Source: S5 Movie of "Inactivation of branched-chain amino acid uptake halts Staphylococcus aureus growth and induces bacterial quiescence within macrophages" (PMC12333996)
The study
The authors infect cultured human cells, mainly macrophages but also epithelial cells, with S. aureus strains carrying mutations in branched-chain amino acid uptake or synthesis genes, and follow the bacteria and the host cells.

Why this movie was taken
It follows a strain lacking a working BrnQ1, a branched-chain amino acid transporter (JE2 brnQ1), inside non-professional phagocytes. A separate movie shows wild-type bacteria in the same cells. Host cells are 16HBE14o- (immortalized human bronchial epithelial cells) that constitutively make YFP-CWT (yellow), a phagosomal escape marker; accumulated or ring-like yellow signal marks escape. Bacteria express mRFP (red). The grey background looks like transmitted light, but the paper does not say so. Single panel, live confocal imaging. The printed clock runs from 2.4 to 22.8 hours post-infection (hpi) over 95 frames, about 13 min apart if evenly spaced. Scale bar 50 µm.

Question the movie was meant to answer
What happens to these mutant bacteria in epithelial cells over time, and does the escape marker gather at them, and if so when and how often?

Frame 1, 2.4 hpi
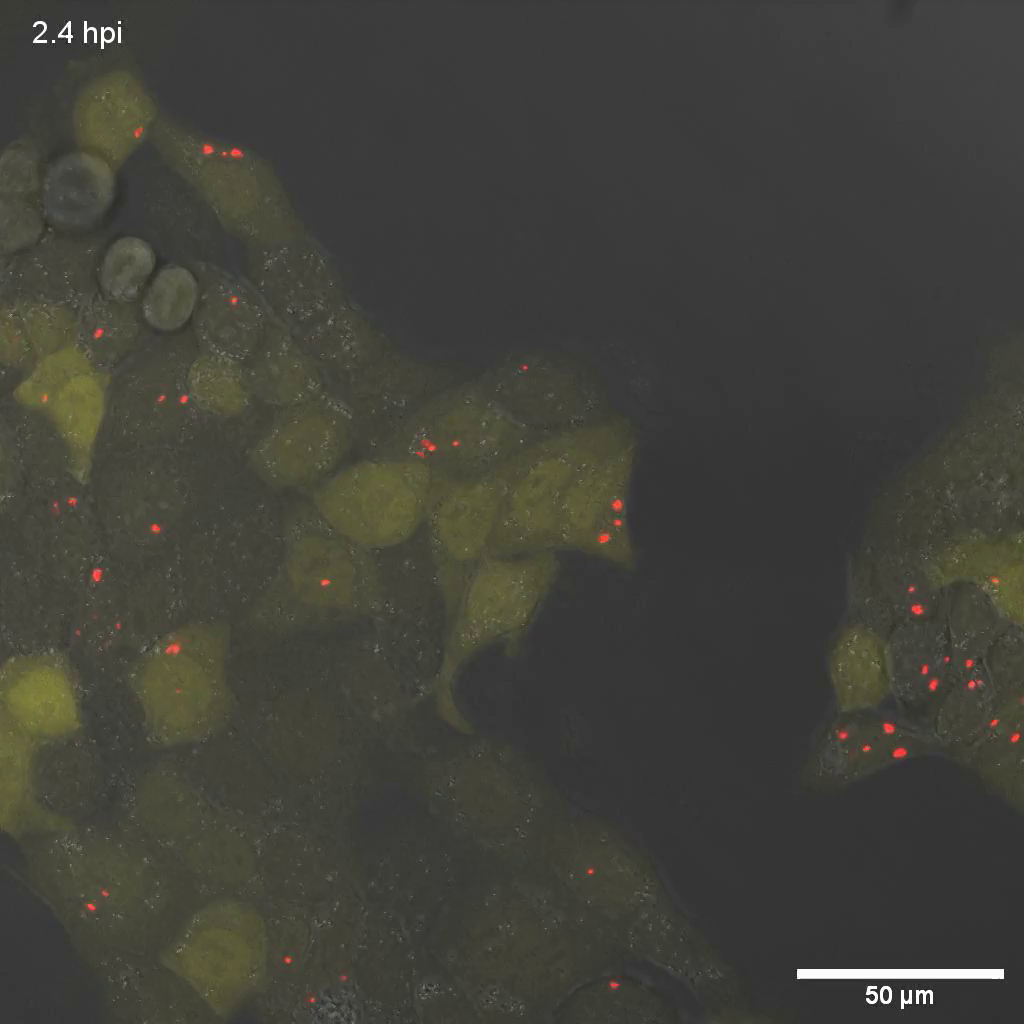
Human bronchial epithelial cells have taken up *S. aureus*, and the question is whether bacteria that cannot import branched-chain amino acids through BrnQ1 can leave the phagosome and grow. From other work, epithelial cells engulf *S. aureus* largely through integrins bound via fibronectin. Bacteria that break the phagosome, typically with toxins such as phenol-soluble modulins, can multiply in the cytosol and kill the host. Isoleucine, leucine and valine feed protein and membrane lipid synthesis, and they also act on CodY, a repressor of many metabolic and virulence genes. Losing BrnQ1 could therefore affect growth, escape or both. YFP-CWT is a host-made protein that binds staphylococcal cell wall; an intact phagosome membrane keeps it out, so its gathering on bacteria reports rupture.

At 2.4 hpi the infection is early. mRFP bacteria form scattered spots about 1–3 µm across, probably one to a few cocci each, unevenly shared among cells. YFP-CWT stays diffuse, with no clear ring or accumulation at bacteria, so they are probably still enclosed, if internalized. Reporter levels vary greatly, and dim cells could hide escape. Most host cells are spread in islands; a few are rounded, either dividing or detaching.

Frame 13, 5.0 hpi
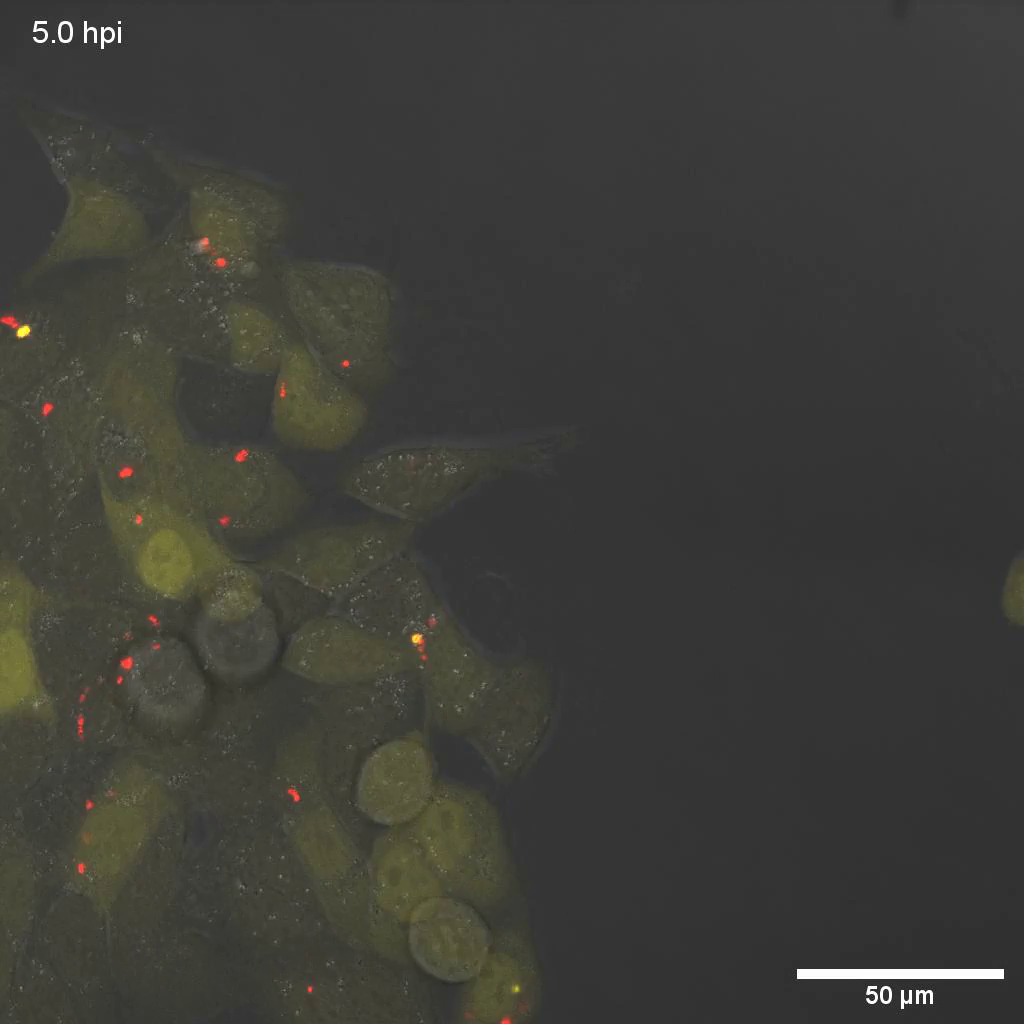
A few brnQ1 mutants break their phagosomes early, at different times in different cells, so losing BrnQ1 does not abolish escape. Within a small bacterial cluster in one epithelial cell, YFP-CWT gathers on a single spot by about 2.8 hpi and stays bright to 5.0 hpi, while its neighbours carry mRFP alone. In a second cell that makes more reporter, mRFP-only spots lie at the free edge until one becomes marked at about 3.5 hpi. It is marked again at 3.9 hpi, is lost from view as the cell moves, and a small marked spot there at 5.0 hpi is probably the same one. Rupture therefore seems local to individual vacuoles, with the reporter held on exposed cell wall. By 5.0 hpi another, very bright YFP-CWT focus lies beside unmarked bacteria at the edge of the view; its onset was not seen.

Most bacteria still lack the marker, and even the earliest-marked cluster has not clearly expanded. Escape has not yet led to rapid growth, perhaps because these bacteria are short of branched-chain amino acids, though a lag would look the same. The host cells remain motile, and their islands move apart. The early rounded pair respreads, suggesting daughters after mitosis, so rounding alone is not evidence of killing.

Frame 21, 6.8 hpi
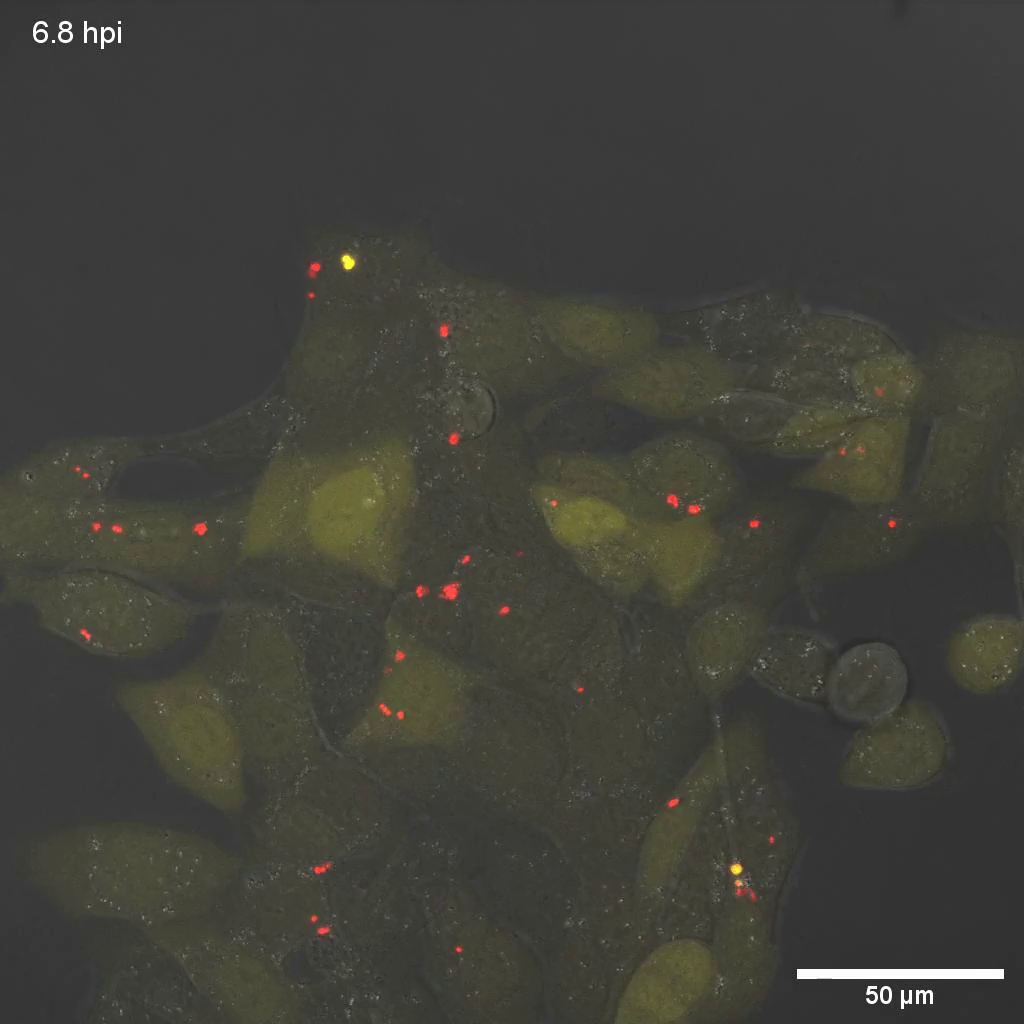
Escape stays confined to individual vacuoles, and the brnQ1 mutants that escape still multiply little, if at all. The two strongly YFP-CWT-marked foci seen earlier persist, and no clear new one appears. The brighter focus is now two-lobed, perhaps one division or two cocci resolving, and has moved from about 4 to 8 µm from its mRFP-only neighbours, so they probably occupy separate compartments. In the other infected cell, one spot stays strongly marked with a weaker one beside it; their intermittent dimming probably reflects movement through focus, not resealing. The small focus that formed near 3.5 hpi leaves view with its cell.

The epithelial cells remain healthy enough to migrate and divide. The sheet spreads into open space, its two marked sites going from roughly 120 to 175 µm apart. Incoming infected cells add bacterial spots without growth. Several rounded cells bleb briefly, then respread, consistent with mitotic exit rather than killing.

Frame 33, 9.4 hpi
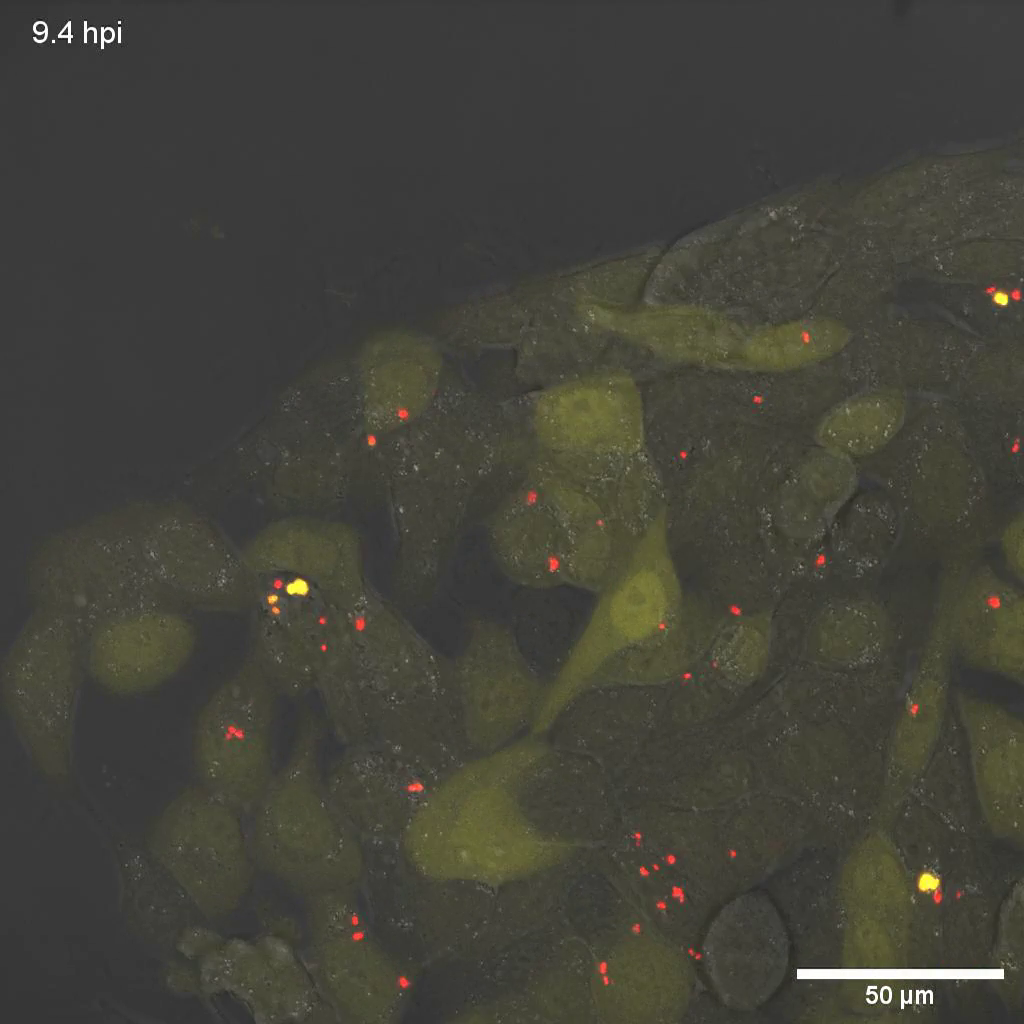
Escape is spreading within one host cell: single mRFP-only spots take up YFP-CWT hours after the first focus did. Beside the bright focus at the sheet's edge, one spot gains marker at about 8.3 hpi and two carry it strongly by 8.7–9.2 hpi, while a third neighbour stays unmarked. Separate vacuoles probably rupture at different times, although progeny of escaped bacteria could also move apart. A YFP-CWT speck without mRFP, seen from about 7.0 to 8.1 hpi, may be shed wall or reporter aggregate and is not counted. The whole group grows from about 17 to 26 µm², so slow division probably follows escape.

In another cell, next to a reporter-bright neighbour, a spot shows YFP-CWT from 8.7 to 9.2 hpi and loses it by 9.4 hpi. Its mRFP dims but persists, so brief damage with repair or a small focal shift would fit.

Two other marked foci are visible at 9.4 hpi. One entered with its cell, onset unseen. The other is probably the earliest-marked focus returning; its main mass now covers about 25 µm², against roughly 10 µm² when it left at 7.2 hpi.

Most brnQ1 mutants remain unmarked, and one compact group disperses without clear multiplication. The epithelial cells still migrate; one rounds and becomes a blebbing pair, probably dividing, and another blebs at 9.4 hpi.

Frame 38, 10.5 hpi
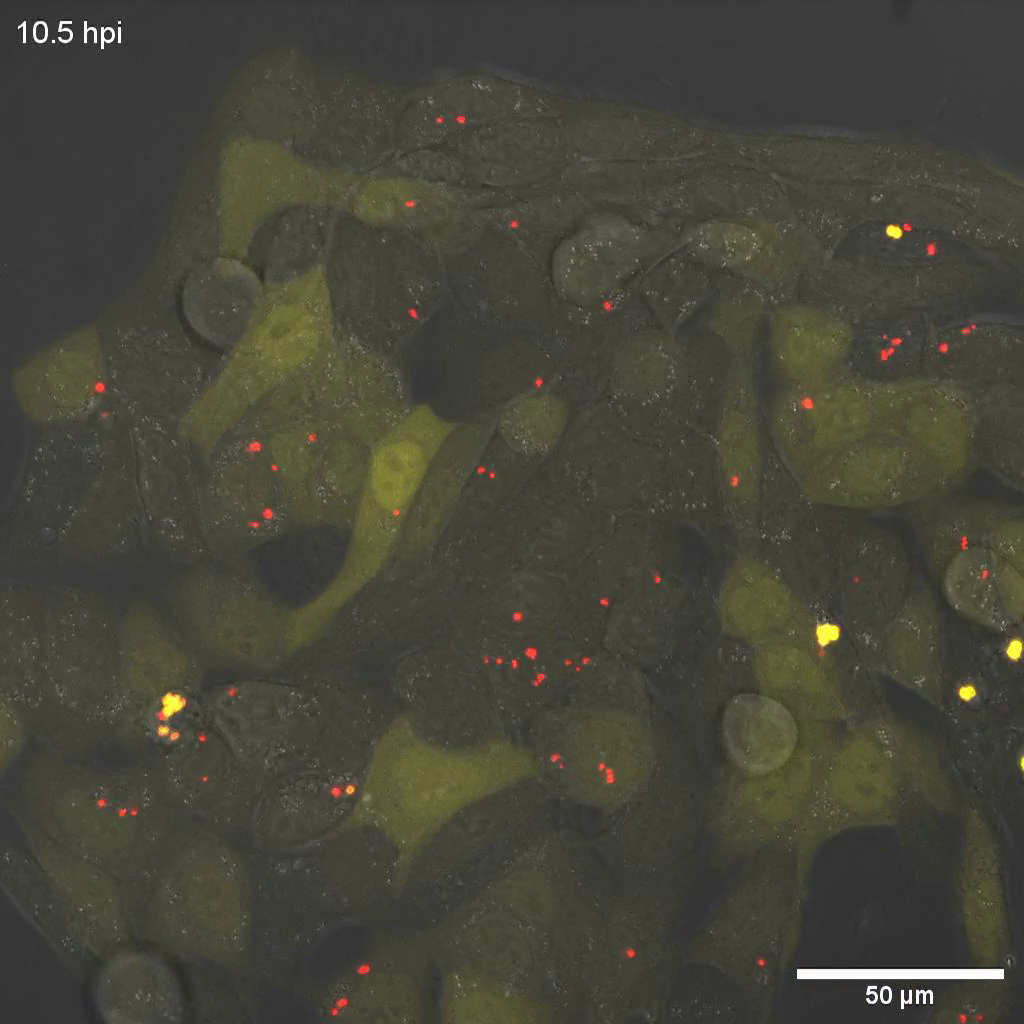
Escape continues one vacuole at a time, and it is not always permanent. In the cell bordering a strongly reporter-expressing neighbour, the spot that briefly carried YFP-CWT before 9.4 hpi is mRFP-only at 9.6–9.8 hpi, then regains the marker from about 10.1 hpi and keeps it at 10.5 hpi, while the spot next to it stays unmarked. Repeated damage to one vacuole that reseals would fit, as would movement in and out of focus; a single fresh rupture fits less well. More bright foci now lie along one side of the view, but at least two arrived already marked inside moving cells, so they do not count as new escape.

The longest-followed group expands from about 26 to 37 µm² while its main focus changes from two lobes to three or more, and another focus has also become lobed. This supports slow division after escape, although rearrangement of a clump contributes to the shape. In contrast, a scattered group of roughly ten mRFP-only spots neither multiplies clearly nor gains marker.

One rounded host cell splits into two by 9.8 hpi and its daughters respread. The blebbing cell becomes a smooth sphere, its fate still open.

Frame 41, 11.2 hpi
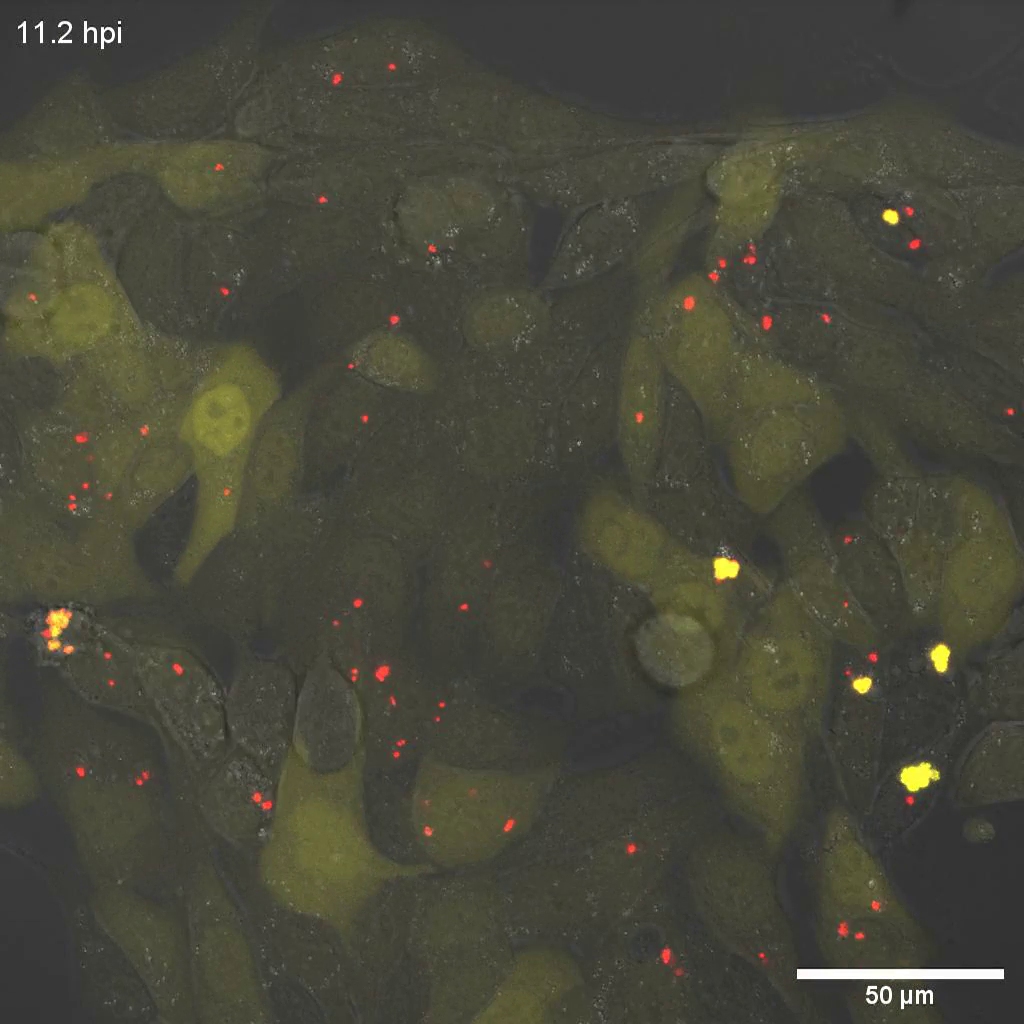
Escape can be short-lived, while bacteria that keep the marker grow slowly. The spot that regained YFP-CWT near 10.1 hpi is still marked at 10.7 hpi but loses it by 10.9–11.2 hpi, while its mRFP and that of its neighbour persist undiminished. This second brief episode is best read as transient recruitment: perhaps vacuole damage followed by repair, or a small shift in focus. BrnQ1-deficient bacteria outside marked vacuoles remain quiescent.

The longest-followed group keeps its marker and reaches about 43 µm². mRFP becomes more apparent as YFP-CWT dims, and individual lobes stand out; the local reporter may be limiting, or a different optical plane may be sampled. Its surroundings look condensed and granular, possibly early host stress, though no lysis is visible. A larger, grape-like marked focus, about 8 µm across, arrives already marked, so it suggests growth after escape elsewhere but adds no new onset. Scattered mRFP-only bacteria spread with their motile hosts without clear multiplication.

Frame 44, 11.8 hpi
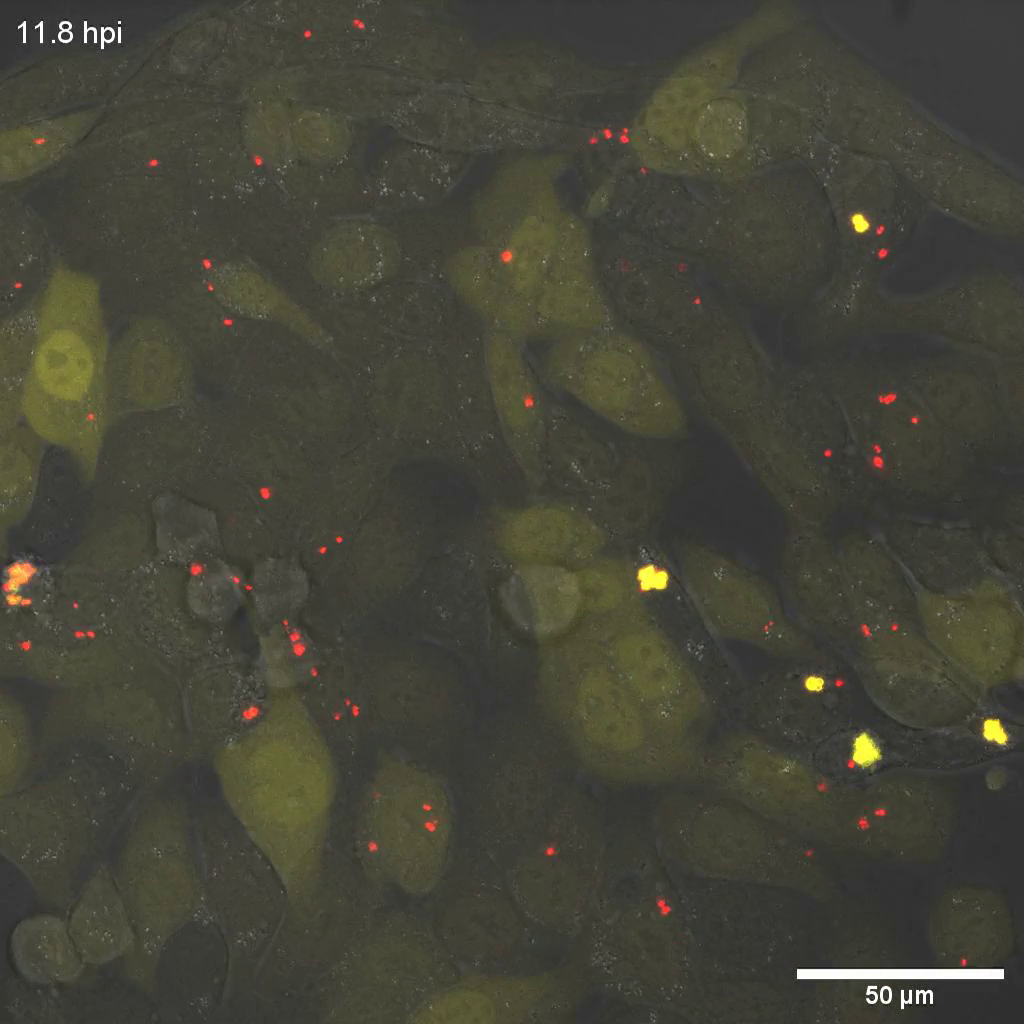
BrnQ1-deficient bacteria that have escaped show no new YFP-CWT recruitment, but at least one marked group keeps growing. The central marked focus expands steadily from about 30 to 39 µm² while its host stays spread, whereas the others hold. The grape-like focus compacts and turns but stays about 7–8 µm across, and an adjacent mRFP spot remains unmarked, so protection and exposure still coexist within a few micrometres. At the longest-followed group, mRFP keeps gaining over YFP-CWT, consistent with limited or fading reporter. Two marked foci beside the gap separate from about 20 to 45 µm, probably carried by different migrating cells. A newly arrived mRFP-only group shows no marker.

The epithelium remains proliferative around these bacteria. Two elongated, rounding cells give rise to about four compact bodies by 11.8 hpi, most simply two near-synchronous divisions, though shrinkage or fragmentation is possible until they respread. Unmarked bacteria lie among them, so division could distribute intact vacuoles to daughters without escape. The smooth round cell beside the central marked focus remains unresolved, with no visible lysis.

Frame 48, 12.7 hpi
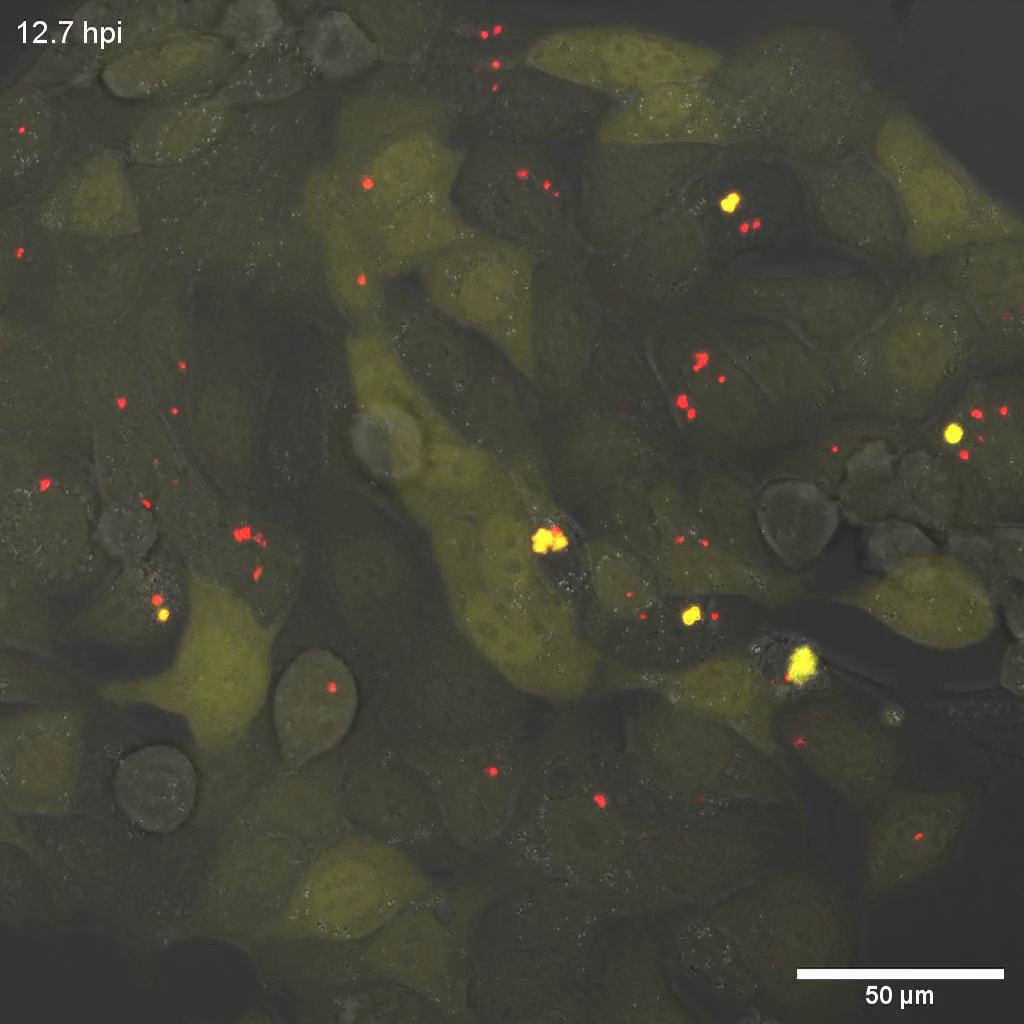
BrnQ1-deficient bacteria can still reach the cytosol past 12 hpi, but rarely. Beside a strongly reporter-expressing cell, an mRFP-only spot resolves into a pair, one of which gains YFP-CWT by 12.5 hpi and keeps it at 12.7 hpi. This is a probable rupture of a single vacuole, though two time points cannot exclude another transient. Most other mRFP spots remain unmarked and do not multiply clearly. A compact marked focus enters already labelled, while the longest-followed group leaves view.

The grape-like focus grows little, yet its host draws in from an elongated shape to a small granular body trailing a thin process. This suggests stress or early toxicity, perhaps from escaped bacteria, but also fits ordinary retraction during migration. mRFP now shows along one side of the central marked focus, perhaps bacteria with less bound reporter.

Among the four compact bodies, some flatten, favouring division over fragmentation. Elsewhere, cells near the newly arrived focus round up and become lobed, possibly dividing.

